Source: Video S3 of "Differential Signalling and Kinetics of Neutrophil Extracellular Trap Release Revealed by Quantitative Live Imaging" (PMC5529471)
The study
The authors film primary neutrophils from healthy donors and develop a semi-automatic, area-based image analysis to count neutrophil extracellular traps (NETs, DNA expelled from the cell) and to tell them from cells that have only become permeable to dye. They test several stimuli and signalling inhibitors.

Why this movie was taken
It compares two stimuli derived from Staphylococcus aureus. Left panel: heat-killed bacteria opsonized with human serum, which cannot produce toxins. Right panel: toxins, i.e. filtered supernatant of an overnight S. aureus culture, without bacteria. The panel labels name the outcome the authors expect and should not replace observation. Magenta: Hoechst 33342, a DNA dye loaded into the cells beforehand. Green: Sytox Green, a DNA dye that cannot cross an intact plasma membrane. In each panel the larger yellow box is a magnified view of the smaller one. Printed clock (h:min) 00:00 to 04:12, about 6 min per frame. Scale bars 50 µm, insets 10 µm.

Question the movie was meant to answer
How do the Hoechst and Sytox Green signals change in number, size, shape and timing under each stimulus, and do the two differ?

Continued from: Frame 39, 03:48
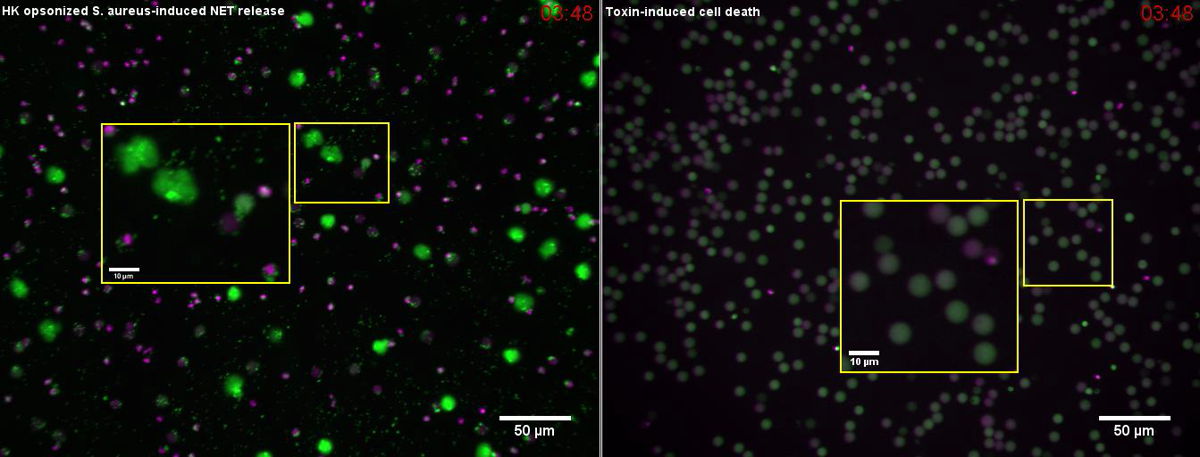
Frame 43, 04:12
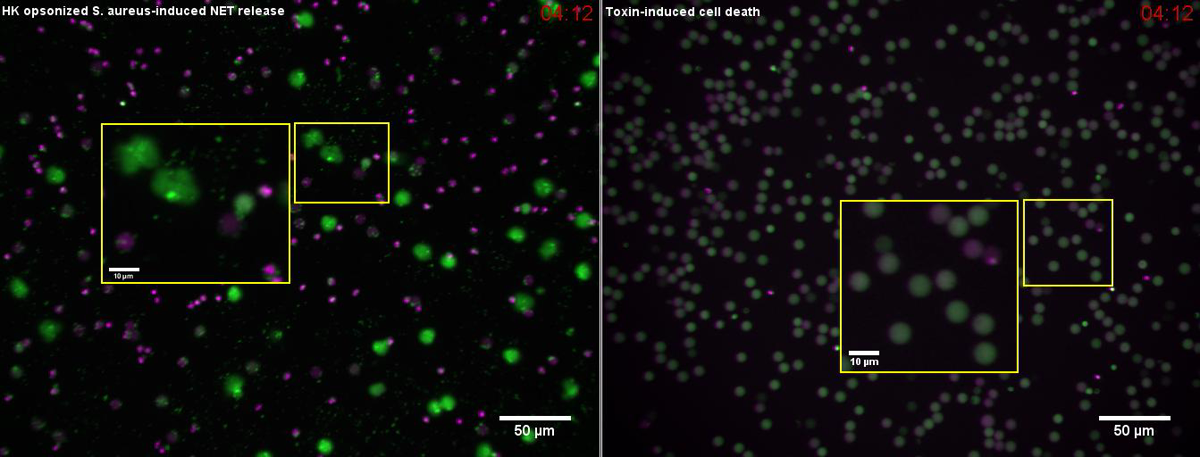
NET formation is still recruiting neutrophils facing bacteria as the movie ends: about five more convert, for roughly thirty large Sytox-bright patches. Most newcomers look decondensed first. One dull nucleus fills with Sytox by 03:54. Another cell, still compact at 03:48, becomes a pale disc at 03:54 and a ragged patch at 04:00. A third stays dull until 04:06, then takes up Sytox by 04:12. The dull phase therefore varies in length, while dye entry is quick once the membranes fail. In the magnified region, a compact nucleus swells from about 3 to 5 µm with little Sytox, perhaps the next to convert, while the third nucleus stays a dim disc. About twenty other nuclei across the field are broad and dull without bright Sytox. Some compact cells still move and touch patches, so many neutrophils have not committed.

Toxin-injured nuclei barely change; the last compact magnified one stays half loosened, a dim DNA halo around one side of a bright core. Toxins thus produced early dye entry followed by widespread, confined swelling; opsonized bacteria produced staggered, abrupt expansion in a minority, mostly after a Sytox-poor loosening, probably NETs retained around the cell remnants.

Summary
Neutrophils bind serum-coated bacteria and engulf them, and some later release DNA as NETs. Toxins instead damage neutrophil membranes directly. Facing bacteria, neutrophils crawled and gathered Sytox-stained specks during the first 24 minutes, then slowed, and some heavily loaded cells had stopped by 00:42. One cell became a large Sytox-bright patch at 01:12-01:18. Others followed on their own schedules: about five patches by 02:18, eleven by 02:36, nineteen by 03:12 and thirty by 04:12. Most of these nuclei dulled and broadened first, for one frame or many, then filled with Sytox within one or two frames, which suggests chromatin loosening before membrane failure. The DNA stayed as masses about 9-12 µm wide, and many neighbours remained compact.

Toxin-exposed neutrophils excluded Sytox at first and nearly stopped crawling within about 24 minutes. Faint Sytox then entered compact nuclei, reaching about a quarter of them by 00:24 and 60% by 00:42, probably through toxin-made pores. From 00:48 the nuclei rounded and swelled from about 4 to 6 µm: half by 01:18, nearly nine in ten by 01:54. Sytox went on rising while the DNA stayed confined in stationary discs.

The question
The two responses differ in all four respects. With bacteria, large Sytox signals are few, intense, irregular and about 9-12 µm wide; they appear asynchronously from 01:18 and are still accumulating at 04:12. With toxins, most nuclei become dim, round, uniform discs of about 6 µm between 00:48 and 01:54, then mainly gain Sytox. The order differs too: toxin nuclei usually leak first and swell later, while most NET candidates loosen with little Sytox and then fill suddenly. In toxin cells Hoechst dims mostly because the same DNA covers more area. The contrast is clearest at 01:18, 02:36 and 04:12.

The movie answers the descriptive question clearly, but the biological one only partly. No plasma membrane or NET protein is labelled, so DNA expulsion is unproven, and about twenty dim bacterial-field discs fall between classes. One field per stimulus gives no donor variation.

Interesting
1. The order of leaking and swelling may separate the two deaths better than final size. Toxin nuclei gained Sytox for about half an hour while compact, then swelled with total Hoechst nearly unchanged; the bacterial field mostly showed the reverse. In PMA-driven NET formation, chromatin swells to fill the cell before the plasma membrane ruptures (PMC6138659). I am confident of the toxin order, less of the bacterial one, because cargo obscures faint Sytox. Imaging a membrane marker, labelled histone and lamin together would test it.

2. The two older magnified patches formed minutes apart in neighbouring cells. Released DNA or oxidants might prompt neighbours, or both cells might simply have reached the same stage. Confidence is low: this is one pair with unequal loads, and other neighbours stayed compact. Compare neighbour timing with randomized positions, with and without DNase or oxidant scavengers.

3. A few toxin-exposed nuclei stayed compact long after the rest swelled, and not for one reason. One magnified straggler filled with Sytox for over an hour before swelling abruptly at 02:48-02:54; another took up little and only half loosened after 03:30. Fewer toxin receptors, a stiffer nucleus or another cell type are all possible. The delay is clear, its cause unknown. Stain for lineage markers and for leukocidin receptors such as C5aR1, which PVL and HlgCB bind (PMC7174503), then compare with the order of leaking and swelling.

